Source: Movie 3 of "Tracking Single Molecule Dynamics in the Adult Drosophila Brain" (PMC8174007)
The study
The authors image single molecules of the presynaptic protein syntaxin1A, tagged with the photoconvertible fluorophore mEos2, in dissected adult Drosophila brains, and measure how they move during neural stimulation and under general anesthetics.

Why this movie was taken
It is a control for the imaging solution. By its caption and file number, it shows HL3.1 (a hemolymph-like saline used for dissection and imaging) with no brain tissue, so no tagged neurons should be present. The frames carry no label, so a mix-up with a live or fixed brain recording cannot be excluded. In the brain recordings a weak 405 nm laser converts mEos2 from green to red and a 561 nm laser excites the red form, with oblique (HILO) illumination, a 100x objective and 30 ms exposures; the settings are not restated for this movie. Single grayscale panel, 500 frames, 256 by 256 pixels; bright means more detected light. There is no printed clock or scale bar, and the playback rate is not given. Small coloured marks at the top left corner are unexplained.

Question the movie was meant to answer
Does the solution alone give any fluorescent signal, and if so how does it behave from frame to frame?

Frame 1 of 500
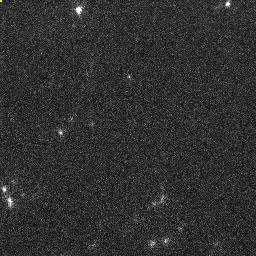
In the brain recordings, the system is syntaxin1A, a SNARE protein of the presynaptic membrane that helps drive vesicle fusion. It diffuses within that membrane and slows when it is held in clusters or SNARE complexes, and converted mEos2 lets single molecules be followed. This control asks how much of such a signal could come from the bath alone. HL3.1 is a buffered mix of salts and sugars that bathes the neurons, and none of its main ingredients should fluoresce appreciably under 561 nm light.

Even so, the field is not empty. About ten compact sources of differing brightness, plus a dim, elongated patch, stand out from an otherwise dark, noisy background. A small molecule free in saline would travel several micrometres in a 30 ms exposure and blur away, so these emitters are probably stuck to the glass, carried on larger particles or held in something solid. Fluorescent impurities or debris would fit. If the file is actually a brain recording, tagged syntaxin1A in nerve membranes would fit too, and the sparse, patchy layout does not settle it. Later frames can help: fixed impurities should stay put, whereas single mEos2 molecules should blink, bleach in one step and, in living membrane, wander.

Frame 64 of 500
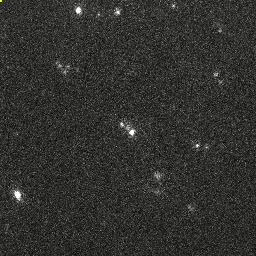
The bath carries emitters that turn over quickly, apart from one lasting fixed source and a few shorter holds. The bright spot near the upper edge keeps its place and brightness in every frame so far, about two seconds at 30 ms per frame. It is probably an impurity or aggregate stuck to the glass, since a single mEos2 molecule would be expected to blink or bleach sooner. A central emitter switches on at frame 54 and is still in place at 64, and others hold for 0.2 to 0.4 seconds, such as one above the centre from 20 to 32. So particles from the saline probably also bind the glass for a while, although an immobile fluorophore switching on would look the same. Most emitters, however, are not held.

Many signals are pairs, short chains or mottled patches. A particle drifting in and out of focus during an exposure would spread its photons this way, so particles diffusing in the saline seem likely. The count varies without steady decline, as if the bath resupplies them. Tagged syntaxin1A in nerve terminals should reappear at favoured sites; none is evident, which favours a tissue-free bath.

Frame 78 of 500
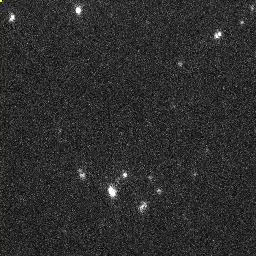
Some emitters in the bath now appear to be held for a while and then lost, between the permanently fixed source and the fast-changing rest. The central emitter, in place since frame 54, fluctuates in brightness but does not fade: it is near full strength at 74 and 75, weaker at 76 and gone at 77, as if it was lost during one exposure. Release from the glass, or one-step bleaching or blinking of an immobile fluorophore, mEos2 included, would each fit; piecemeal bleaching of many fluorophores would not.

A large, elongated emitter near the left edge appears at 63 to 64 and is lost just as abruptly after 67. A similar one settles in the lower centre at 75 to 76 and stays through 78. They may be different aggregates or one that moved; nothing seen in between links them.

Most other signals still change from frame to frame, fitting particles drifting through focus. For the tracking, such temporarily stuck emitters matter most, because they could pass for immobile syntaxin1A.

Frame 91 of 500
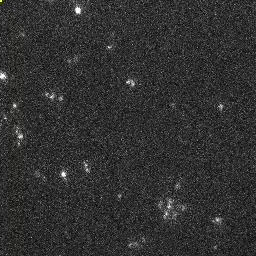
The bath releases or loses its second held emitter, while mobile ones keep passing through. The elongated emitter in the lower centre stays put at nearly constant brightness through frame 81, is dimmer at 82 and is gone at 83. The source near the upper edge dims in that same frame and then recovers, and the few mobile emitters look hazy, so the dimming at 82 is probably a momentary focus lapse. The loss itself is abrupt. Release of the whole particle would fit; an aggregate losing its fluorophores piecemeal would not. A barely detectable spot right of centre keeps its place and may be another fixed emitter.

Elsewhere, few emitters hold their place between samples. The low count at 82 reflects the lapse at least in part, so the well over ten in view at 91 are weak evidence for resupply from the saline. At 91 a broad, mottled cluster lies right of the lower centre, far wider than the fixed source. One immobile mEos2 molecule in focus could not make it; a defocused or fast-moving particle, or several together, could. A tracker might split it into several false molecules.

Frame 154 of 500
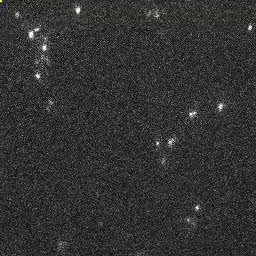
A second emitter in the bath is now held, while the source near the upper edge goes fully dark for a time and comes back. Right of centre, an emitter keeps its place from frame 91 to 154, about two seconds at 30 ms per frame, fluctuating in brightness without fading. It is probably an adsorbed particle, because one mEos2 molecule would be expected to go dark or bleach.

The upper-edge source vanishes between frames 105 and 106 and returns at 126, in the same place and at the same brightness, after about 0.6 seconds. The bright spots near it at 112 and 123 are other emitters at different places. The right-of-centre emitter stays lit meanwhile, so neither focus nor illumination failed. Many independent fluorophores would hardly switch off and on together. One emitter with a long dark state, or a particle that leaves the spot on a tether and comes back, fits better; replacement by an equally bright particle at the same point is less likely.

At 101 even the held emitters blur, so the scarcity of emitters then reflects focus. The mottled cluster has dispersed or moved, and mobile emitters remain plentiful at 154, so bleaching has not depleted the bath.

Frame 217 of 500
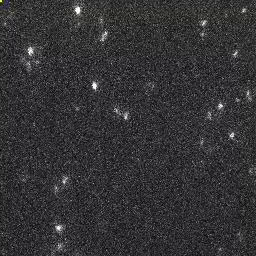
Fluorescent particles in the bath keep arriving and leaving while two adsorbed ones stay put. The upper-edge source is bright and in place throughout. At frame 207 a second emitter lies right beside it, so passing neighbours can crowd this site.

The emitter right of centre has now held since frame 91, nearly four seconds if exposures are 30 ms. It drops to about half its brightness around 175 and again at 202 to 207, each time for several frames, then recovers. Recovery argues against progressive bleaching and fits a cluster whose few fluorophores flicker, or a particle rocking on the glass; a single blinking mEos2 molecule is less likely but not excluded.

Other bright holds are short. One on the left and one below the centre last about 0.2 seconds around frame 160, and one in the upper right lasts from 209 to 218. A bright emitter left of centre appears at 216, one frame after a mobile emitter lay close to that spot, as expected if a particle lands from the saline. The upper left region is almost empty at 196 and 207, then occupied again at 217. Because the upper-edge source stays sharp at 207, defocus cannot explain the low count then, which supports resupply from the saline. Loose strings of emitters, as at 175, do not persist, so they give no sign of fixed nerve terminals.

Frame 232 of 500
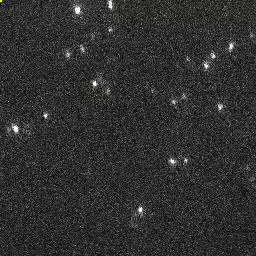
The glass now appears to hold a third bright emitter besides the two long-lived ones. Left of centre, below the upper-edge source, it stays sharp and bright in every frame from 217 to 232, about half a second at 30 ms per frame. It is probably a fluorescent particle freshly adsorbed from the saline, though a single immobile mEos2 molecule could last this long.

A faint, hazy emitter just below and to its left also keeps its place from 217 to 227 and is undetectable by 229. It is probably dim or slightly out of focus, and bleaching, blinking or release could each explain its loss.

The right-of-centre emitter dims again, then recovers by 229, as before. Other emitters keep rearranging, including neighbours crowding the upper-edge source at 222 and 225. Brief holds like these could pass for immobile syntaxin1A in tracking.

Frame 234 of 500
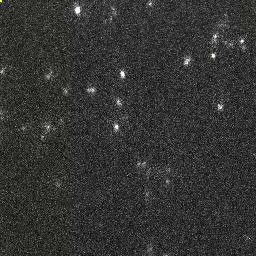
The glass appears to lose its third held emitter here, probably by release into the saline. Left of centre, that emitter is still bright at 233, perhaps nudged about a pixel, and its site is dark at 234. A smeared emitter lies six or seven pixels away. If it is the same particle, it came loose and moved too far in one frame for typical membrane syntaxin1A; it could equally be a passer-by, with the original blinking or bleaching in one step.

A small emitter in the upper right now holds its place through all three consecutive frames, as do the upper-edge and right-of-centre sources. Most other signals rearrange even from one frame to the next. Near the left edge, a compact bright emitter gives way to scattered patches. This fits freely diffusing particles, though blinking cannot be excluded for each. So fast turnover is real and was not created by the sparse sampling of earlier notes.

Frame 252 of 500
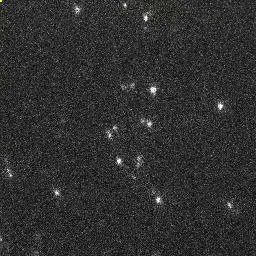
The glass gains held emitters and loses two, while the two long-lived sources change independently. The right-of-centre source is faint at 243 and bright again by 244. The upper-edge source stays bright through 247, then drops within a frame or two to roughly 60 percent and stays there through 252, when the other is at full strength. A shared loss of focus or illumination is therefore unlikely. Its image also narrows and shifts slightly as it drops, as if one of two or more emitters lying almost together had bleached, switched off or left. Rocking on the glass is a weaker fit to so clean a step.

The small upper-right emitter is faint at 240 and gone by 243. One toward the lower left holds from 236 to 241 and is also gone by 243. Just below centre, a new emitter holds from about 245 to 252, perhaps freshly adsorbed, and another switches on toward the lower left at 252.

Elsewhere turnover continues. A diagonal string at 243 is absent at 246, and a mottled cluster at 249 is absent at 252. This again suits particles drifting in saline better than fixed nerve membrane.

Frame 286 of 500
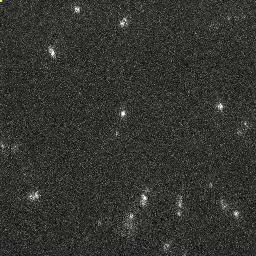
The glass loses three held emitters over this interval, while its two long-lived particles behave differently. The upper-edge source does not recover: from 253 to 277 it stays at roughly 60 percent of its earlier brightness. A lasting single step fits bleaching or loss of one part of the particle better than rocking. At 278 to 281 it looks wide and double and seems brighter, because another emitter lies right beside it; it then fluctuates at 282 to 286. The right-of-centre source, by contrast, dims and recovers several times between 256 and 272, so its flicker is still reversible.

Toward the lower left, the emitter that switched on at 252 keeps its place and brightness through 283, about one second at 30 ms per frame, and is gone at 284. Release into the saline fits, but so does one-step bleaching or blinking of an immobile mEos2 molecule. The emitter below centre lasts to 262, and one on the left holds from 274 to 285.

Other signals still rearrange and remain numerous at 286, consistent with continued exchange with the bath.

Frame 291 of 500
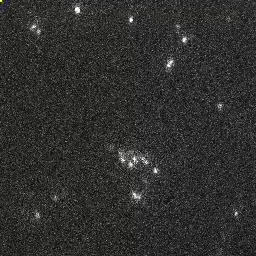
Three adsorbed emitters hold their places through six consecutive frames while the rest of the fluorescent population moves on, as expected for a saline bath exchanging with glass. The third is newly recognised: toward the lower right, it stays put from 286 to 289, almost vanishes at 290 and is back at the same spot at 291. Blinking of an immobile fluorophore, mEos2 included, or rocking on the glass would fit; permanent bleaching would not. The right-of-centre source dims at 290 and 291 while the upper-edge source stays bright, so defocus is unlikely.

Below centre, a broad, mottled patch roughly 35 pixels wide appears at 291, where 290 showed only a couple of emitters at its left side. An aggregate is unlikely to assemble within one frame. The patch is probably the path of one fast particle during the exposure, or several crossing together. If pixels are near 0.1 micrometre, one protein-sized molecule could travel that far, so my preference for large aggregates now looks too strong.

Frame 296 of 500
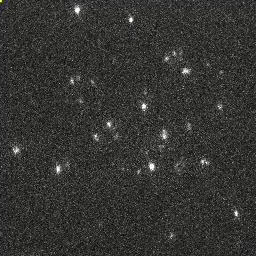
One mobile particle may be settling onto the glass. Below centre, bright emission recurs close to one place from 291 to 296, shifting by several pixels between frames until 294, less into 295, and hardly at all by 296, where it is compact. Adsorption from the saline would slow a particle this way, but with neighbours so close, different particles could be mistaken for one.

The mottled patch has resolved at 292 into several separate emitters that disperse over the next frames. That favours several particles crossing together, so my single-fast-particle reading of frame 291 now looks less likely.

A fourth held emitter should be counted: two sources near the upper edge keep their places in all six frames. The lower-right emitter dims at 293 and 295 but recovers each time, so it flickers or rocks rather than bleaches. Most others rearrange every frame, and more are in view at 296 than at 291, so exchange with the bath continues.

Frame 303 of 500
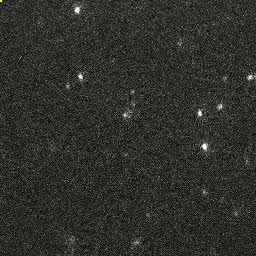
The bath is exchanging particles with the glass: two emitters settle while two held ones are lost. Between the centre and the right edge, one site is empty at 298, lit at 299 and at full strength from 300 to 303. A second emitter appears above it at 302 and stays. Adsorption from the saline would explain both, though an immobile fluorophore switching on would look the same.

The right-hand one of the two sources near the upper edge is undetectable from 299, without fading first, so release, blinking or one-step bleaching all fit. A central emitter is steadily bright from 297 to 300, leaves only a faint trace at 301 and is gone by 302. That is also an abrupt loss, within a single exposure, and fits the same explanations. The long-lived upper-edge source dims to about 60 percent at 298 to 300 and is bright again by 301, so it is flickering too.

The particle below centre that I suggested was settling breaks into scattered emission at 297 and is gone by 298, so it did not stay bound. Mobile emitters fall from about twenty at 297 to few at 302, while held ones remain sharp, so patchy supply from the bath is likelier than defocus.

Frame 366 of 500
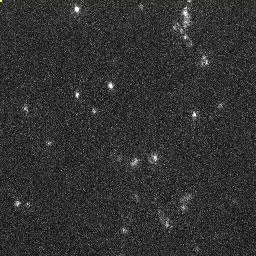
Particles in the bath bind the glass only briefly, apart from the two long-lived sources, and one of those now weakens. The two emitters I described as settling at frame 303 hold only to 304 and 309, about 0.2 seconds each at 30 ms per frame; release, blinking or bleaching all fit. A bright emitter later seen near the upper of these sites is a short distance off, so it is probably another particle.

The right-of-centre source drops at 321 to about a third of its brightness, after nearly seven seconds of holding, and is faint for most of the rest of the interval. The brightness there at 342 to 346 comes with neighbours crowding the site, and the source is faint again by 347, so it is not clear evidence of recovery. A step that mostly lasts fits bleaching or loss of part of the particle better than the earlier reversible flicker, although brief weak flares follow. The upper-edge source persists, dimmer from about 341 to 361, and is crowded by a neighbour at 355.

Other holds are short: a faint left emitter to about 326, one toward the lower right to 318, and a bright one in the upper centre from 324 to 338. The ragged upper-right chain at 366 was absent at 355, so it is probably several passing particles, not a nerve process.

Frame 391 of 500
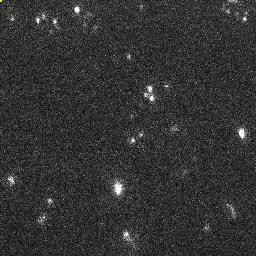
The glass now holds little that is bright besides the upper-edge source, while the saline keeps exchanging fluorescent particles with it. That source stays in place throughout, though neighbours crowd it at frames 370 and 374. The faint emitter right of centre, the other long-lived source, remains at its site with brief flares, as at 367 and 375. It is still there at 379 and is undetectable from 381 to 391. Bleaching or release would fit; it has dimmed before, but not to nothing for so long, so loss is likely though not certain.

A bright emitter just left of the midline and above the centre, in place since 363 to 364, stays at full strength to 377 and is gone by 379 without gradual fading. Release, blinking or one-step bleaching could each explain this. A very faint emitter near the upper edge, right of the midline, persists. It lies clearly apart from the source I lost at 299, so it is a different, much dimmer adsorbed emitter.

The upper-right chain is gone by 370, supporting transient particles. Emitters are sparse at 383 but numerous at 391, including an unusually large, bright one below centre, more like an aggregate than one in-focus mEos2 molecule.

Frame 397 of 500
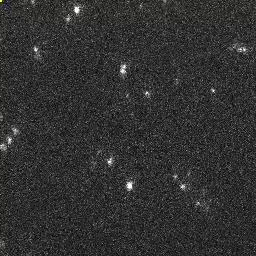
The glass holds two emitters near each other in the lower centre only briefly, then loses both. The large, bright one below centre keeps its place and brightness at 392 and is gone at 393. If it is an aggregate with many fluorophores, they are unlikely to have bleached together within one frame, so release into the saline is more probable. Its smaller neighbour below stays at or very near its site through 393, then almost vanishes at 394.

About ten pixels from the large emitter's old site, a bright spot is present at 396 and more compact at 397, barely moved. This may be a newly adsorbed particle, but two frames cannot establish binding.

The upper-edge source stays bright throughout, and the very faint one right of the midline reappears at the same spot. No emitter holds at the right-of-centre source's site, making release or bleaching likelier. Nearly everything else rearranges each frame: the long string at 393 is gone by 394, as expected of passing particles rather than nerve membrane.

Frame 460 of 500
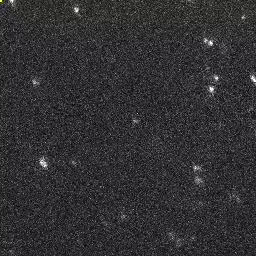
The glass keeps its one durable bright particle, while the saline goes on delivering fluorescent particles that mostly do not stay. The upper-edge source remains at its site throughout this interval, now nearly 14 seconds into the movie at 30 ms per frame. It is dimmer for spells of a few tenths of a second, from about 401 to 422 and again from about 448 to 460, so it still flickers between brightness levels. At frame 429 it blurs along with every other emitter and is sharp again at 430, so that dimming is a focus lapse.

The bright lower-centre particle that I suggested had just adsorbed is nearly gone at 398, so any binding was very brief, though bleaching or blinking is possible. A very dim emitter just above and right of centre stays at one spot from 397 to about 442, then is not evident there; it is probably a weakly fluorescent adsorbed particle. A brighter emitter holds right beside the upper-edge source from 442 to 457, about half a second, and one near the lower edge from 435 to 442.

Most other emitters differ from frame to frame, and more than ten remain at 460. Continued supply from the bath still fits better than fixed nerve membrane.

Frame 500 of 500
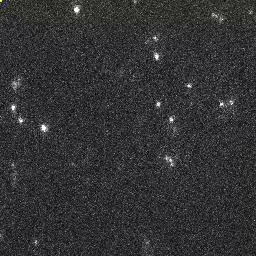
The saline ends the recording still exchanging fluorescent particles with the focal plane, and the glass keeps its one bright, durable particle. The upper-edge source holds its site in every sample and is clearly brighter at 493 and 500 than at 460. It has come out of a dim spell and is again close to, though slightly below, its brightness at the start. So its losses are largely reversible flicker rather than steady bleaching. Lasting about 15 seconds at 30 ms per frame with several brightness levels fits an adsorbed particle with a few emitting units better than one mEos2 molecule; its earlier complete blackout, however, argues against many independent fluorophores.

It is not quite alone: a barely detectable emitter toward the lower left recurs at nearly the same spot at 460, 487, 493 and 500, and a few others as dim also stay put. An emitter appears at 500 within a pixel or two of the lost right-of-centre source, but one frame cannot show whether that source recovered or a newcomer passed.

The groups left and right of the midline at 500 were absent at 493, and emitters are about as numerous as at 460. If the file is correctly labelled, the bath alone gives a mobile, steadily replenished signal, mostly too brief for long tracks, plus a few bound particles that could mimic immobile syntaxin1A. The source of the fluorescence remains unidentified.

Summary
In the brain recordings, syntaxin1A diffuses in the presynaptic membrane and slows when trapped in clusters or SNARE complexes. This bath-only control instead appears to show fluorescent particles in saline exchanging with glass. Times assume 30 ms per frame.

From frame 1 to 500 (about 15 s), compact emitters, short chains and mottled patches come and go. Most rearrange even between consecutive frames, as at 232-234 and 286-303. New emitters appear near the old ones, at distances that grow over one, two and three frames (typically about 1.5, 2.3 and 2.7 micrometres, if pixels are near 0.1 micrometre), so they are diffusing particles rather than fixed ones blinking. Their number fluctuates without steady decline, so fresh particles probably replace those that leave or bleach.

The upper-edge source is seen from start to end, but goes fully dark from 106 to 125 (0.6 s), returns unchanged, drops in one step near 248 to about 60 percent and then flickers between levels, ending close to its first brightness. The right-of-centre source flickers from frame 91, drops at 321 and is gone by 381 (2.7-11.4 s); an emitter at 500 within a pixel or two of its site could be recovery or a newcomer. Other bright holds last up to about a second, as at 216-233 and 252-283, and mostly end abruptly. About a dozen much dimmer emitters, barely visible in single frames, also stay put for seconds. No fixed pattern of nerve terminals emerges.

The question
The solution is not dark: emitters are visible in frame 1, after hundreds of exposures at 366, and still at 500. About a fifth of emitters have one at the same place in the next frame, against about 70 percent in the study's live and fixed brain movies, so most bath signal should yield no long tracks. A related larval study analysed only tracks of eight or more frames (PMC5171881). Roughly twenty bright holds here last that long, and they could pass for immobile syntaxin1A.

A mix-up with the brain recordings is unlikely. Emitters in both brain movies stay within a pixel or two between frames and lie on a brighter, uneven haze, whereas here they jump widely on an even, dark background. The movie cannot identify the fluorescence or say what share of a brain recording it makes up, because laser power and display scaling may differ. Sample preparation is known to add fluorescent impurities in single-molecule imaging (PMC6210800), and impurities would fit.

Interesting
1. Emitters often appear in chains or groups (154, 366, 500). Within one frame they crowd over distances similar to the movement between frames, so a chain may be one fast particle smeared over an exposure; loose aggregates or several particles together remain possible. I am sure of the grouping, less sure of its cause. Shorter exposures and filtered saline would test it.

2. The two long-lived sources change independently and in steps. The blackout at 106-125, while the other source stayed lit, could be a long dark state of one emitter, or a tethered particle leaving and returning. Brightness levels suggest a few emitting units, but many independent fluorophores should not go dark together. I am confident of the events, not the mechanism. Varying laser power should change blinking but not tethered motion; imaging through focus would expose vertical motion.

3. Landing is better supported than release. Just before a bright hold begins, a mobile emitter lies close by about twice as often as chance predicts; just after one ends there is no clear excess, so many holds may end by bleaching or blinking. The sample is small, fewer than thirty holds. Dwell times at different laser powers, and imaging pure water and each HL3.1 ingredient separately on clean glass, would separate these and help locate the source.

